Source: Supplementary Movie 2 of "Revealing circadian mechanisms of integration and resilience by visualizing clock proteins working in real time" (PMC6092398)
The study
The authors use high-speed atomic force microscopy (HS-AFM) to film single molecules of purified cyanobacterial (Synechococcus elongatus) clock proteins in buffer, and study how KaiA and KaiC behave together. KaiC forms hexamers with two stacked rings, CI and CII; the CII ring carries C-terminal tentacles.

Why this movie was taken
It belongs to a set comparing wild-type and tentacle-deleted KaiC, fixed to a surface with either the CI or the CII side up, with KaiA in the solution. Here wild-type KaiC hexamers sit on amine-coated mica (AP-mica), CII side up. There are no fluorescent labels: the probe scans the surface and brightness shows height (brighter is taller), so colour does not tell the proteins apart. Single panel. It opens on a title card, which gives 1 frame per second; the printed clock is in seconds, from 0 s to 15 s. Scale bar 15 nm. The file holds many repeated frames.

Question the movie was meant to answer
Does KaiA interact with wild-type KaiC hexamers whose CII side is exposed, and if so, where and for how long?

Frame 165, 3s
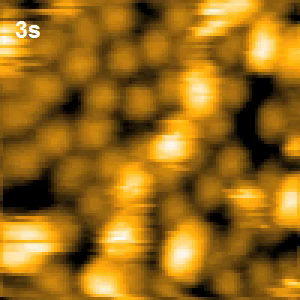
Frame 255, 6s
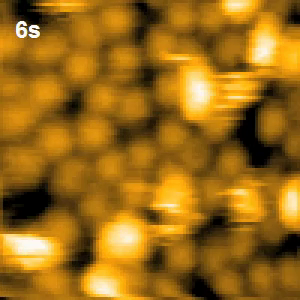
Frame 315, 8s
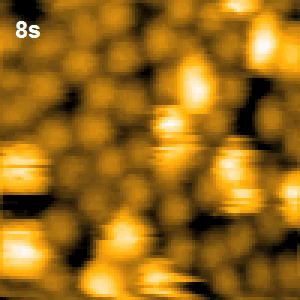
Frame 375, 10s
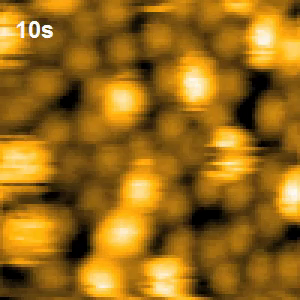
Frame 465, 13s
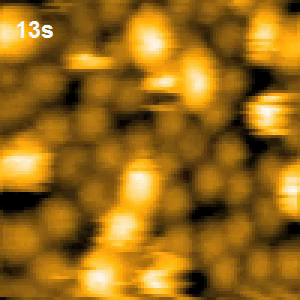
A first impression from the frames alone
Possible hand-over of KaiA between neighbouring hexamers, with a two-site intermediate. The same order appears twice. Site one is tall alone, then sites one and two are tall together and at least partly streaked, then only site two is tall. Below and right of centre: lower site at 4 s, both at 5 s, upper only at 6 s. On the right: lower site at 6 s, two joined lobes at 7 and 8 s, upper only at 9 s. The upper right site is then streaked at 10 s, and at 11 s tall material sits on the hexamer across the gap, about one to one and a half hexamer spacings further. Structural work shows that a KaiA dimer has two C-terminal domains, each able to hold a KaiC tail peptide. One dimer could therefore briefly bridge tentacles of two hexamers and walk across the layer, avoiding full release. In crowded KaiC this would make local rebinding much faster than binding from solution. Two independent KaiA molecules fit equally well at one scan per second.

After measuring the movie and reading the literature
KaiA "hand-over" between neighbours looks like chance
Twice in this 16-image film a bright KaiA spot seems to pass from one KaiC ring to the next, but two such sequences are about what independent binding and release would give, and a sister film taken ten times faster gives no consistent sign of hand-over.

First, what is missing: no opened movie has one-tail KaiA or sparse KaiC, and the only clean 10 fps wild-type record is 10 s long and gives a method-dependent answer. Walking is therefore unsupported, not disproved.

The film shows KaiC hexamers with their tentacle side up while KaiA lands on them as tall spots. The reader saw two places where a spot seems to move to the next hexamer through a moment when both are tall, and proposed that one KaiA dimer walks across the layer.

Both sequences are real. Over 16 distinct scans, the low pair reads 186/104, 161/157, 106/150 at 4-6 s, and the right pair 164/102, 225/165, 187/208, 120/219 at 6-9 s. Material across the gap rises at 11 s as the upper right site empties.

The detail is less tidy. The right-hand site had flickered since the start, and the upper low-pair site has a second, equally near neighbour that emptied in the same scan. Brightness gives no verdict: in the right pair the double state far exceeds either single spot, suggesting two molecules, but in the low pair it stays constant, as one moving molecule would.

The main test is chance. A search of all hexamers found exactly the reader's 2 pairs, against 1.2-1.4 expected (0-4) when each trace is shifted in time. Gain shortly before a neighbour's loss was not enriched: 5 against 10.2. Simulations suggest hand-over in 30% of departures would usually be noticed, but 20% only half the time.

Movie 17, at 10 scans per second, is mixed. A peak-based count found neighbour excess, for example 11 against 4.0 (p=0.002), without distant excess. Fixed-site traces that need the new spot to outlast the old one showed none in 9 of 9 settings. I trust the second more, because streaked spots can switch site labels, but did not prove that cause. Movie 18 showed no excess; Movie 13's extended to distant pairs. Movie 4, without tentacles, has no lasting spots in the frames viewed.

The paper's bound times of 0.44 and 1.12 s, sampled once per second with about four neighbours per hexamer, make chance successions expected. Fig. 1b includes the 8 s frame unmarked; the passages read do not discuss transfer. Some supplementary images remain unopened. The nearest published idea is that a SasA dimer could link KaiC hexamers (PMC3161067).

Conclusion: the observation is right; independent binding is the best explanation; rare transfer stays untested. A longer 10 fps recording with dilute KaiA would settle it.

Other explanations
1. One KaiA dimer bridging two hexamers and walking (about 5%). For: EM/SAXS models tether KaiA about 35 Å above KaiC on a flexible tail (PMC3161067), so reach is plausible; low-pair brightness is conserved; Movie 17 peak count. Against: chance-level counts in the main film; no excess in Movie 17 fixed-site traces; right-pair brightness too large for one molecule.
2. Full release and fast rebinding at a neighbour (about 5%). For: the same Movie 17 peak count. Against: no excess of same-scan exchange in the main film or in fixed-site traces. Rare events not excluded.
3. Tip displacement, or one broad spot shifting between site labels (about 5% for the two named sequences). For: streaked spots; HS-AFM tips can disrupt bound protein (PMC7496922). Against: both right-hand lobes are distinct and tall at 7-8 s; the authors used 1-2 nm amplitude and a 90% set point to limit disturbance. No scan-force series exists to test it.

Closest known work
Nearest, opened: PMC6092398 (source). Same data; transient KaiA on and off single hexamers; in the parts read, no hand-over.
PMC3161067 (opened): KaiA tethered by a KaiC tail, predominantly one dimer per hexamer; suggests a SasA dimer's free domain could bind another KaiC hexamer. Similar bridging idea, different protein, no dynamics.
PMC7496922 (opened): the HS-AFM tip disrupts monodentate more than bidentate streptavidin-biotin; different proteins, bears on rival 3.
PMC7305102 (search hit, not opened): IgG on DNA-origami epitopes. IgG "walking" seen by HS-AFM is a recollection the search did not return.
Left as new: only a negative result, that neighbour successions in this film are not above chance. No paper on KaiA moving between hexamers appeared in 6 searches (openly licensed titles and abstracts only).

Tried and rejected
Peak-based event count, Movie 17: 9 settings, of which 6 gave neighbour p below 0.05 or close to it (0.000 and 0.002 at threshold 130; 0.026 and 0.032 at 145; 0.002 and 0.020 at 160) and 3 did not (0.892, 0.116, 0.066). At threshold 130 distant pairs were also raised (p=0.060 and 0.002), so those two are doubtful; at 145 and 160 they were not. Set aside in favour of fixed-disc traces, where all 9 settings were non-significant. The choice was made after seeing the first result, and the cause of the difference is inferred. With spots required to last two frames there are only 15-39 events, and at the middle threshold one candidate pair remained, at 7.4 s (1 against 0.6 expected).
Movie 13: neighbour excess (64 against 16.9) matched by distant excess (103 against 49.3), blamed on shared line noise and height offset.
Main film, distant pairs: 10 against 6.0, p=0.068 at threshold 150, a sign that site traces may not be fully independent in time.
Box brightness as a molecule counter: the two pairs disagree, and display values are not calibrated height.
Power simulations use assumed rates and ideal sites; random shifting assumes steady rates.

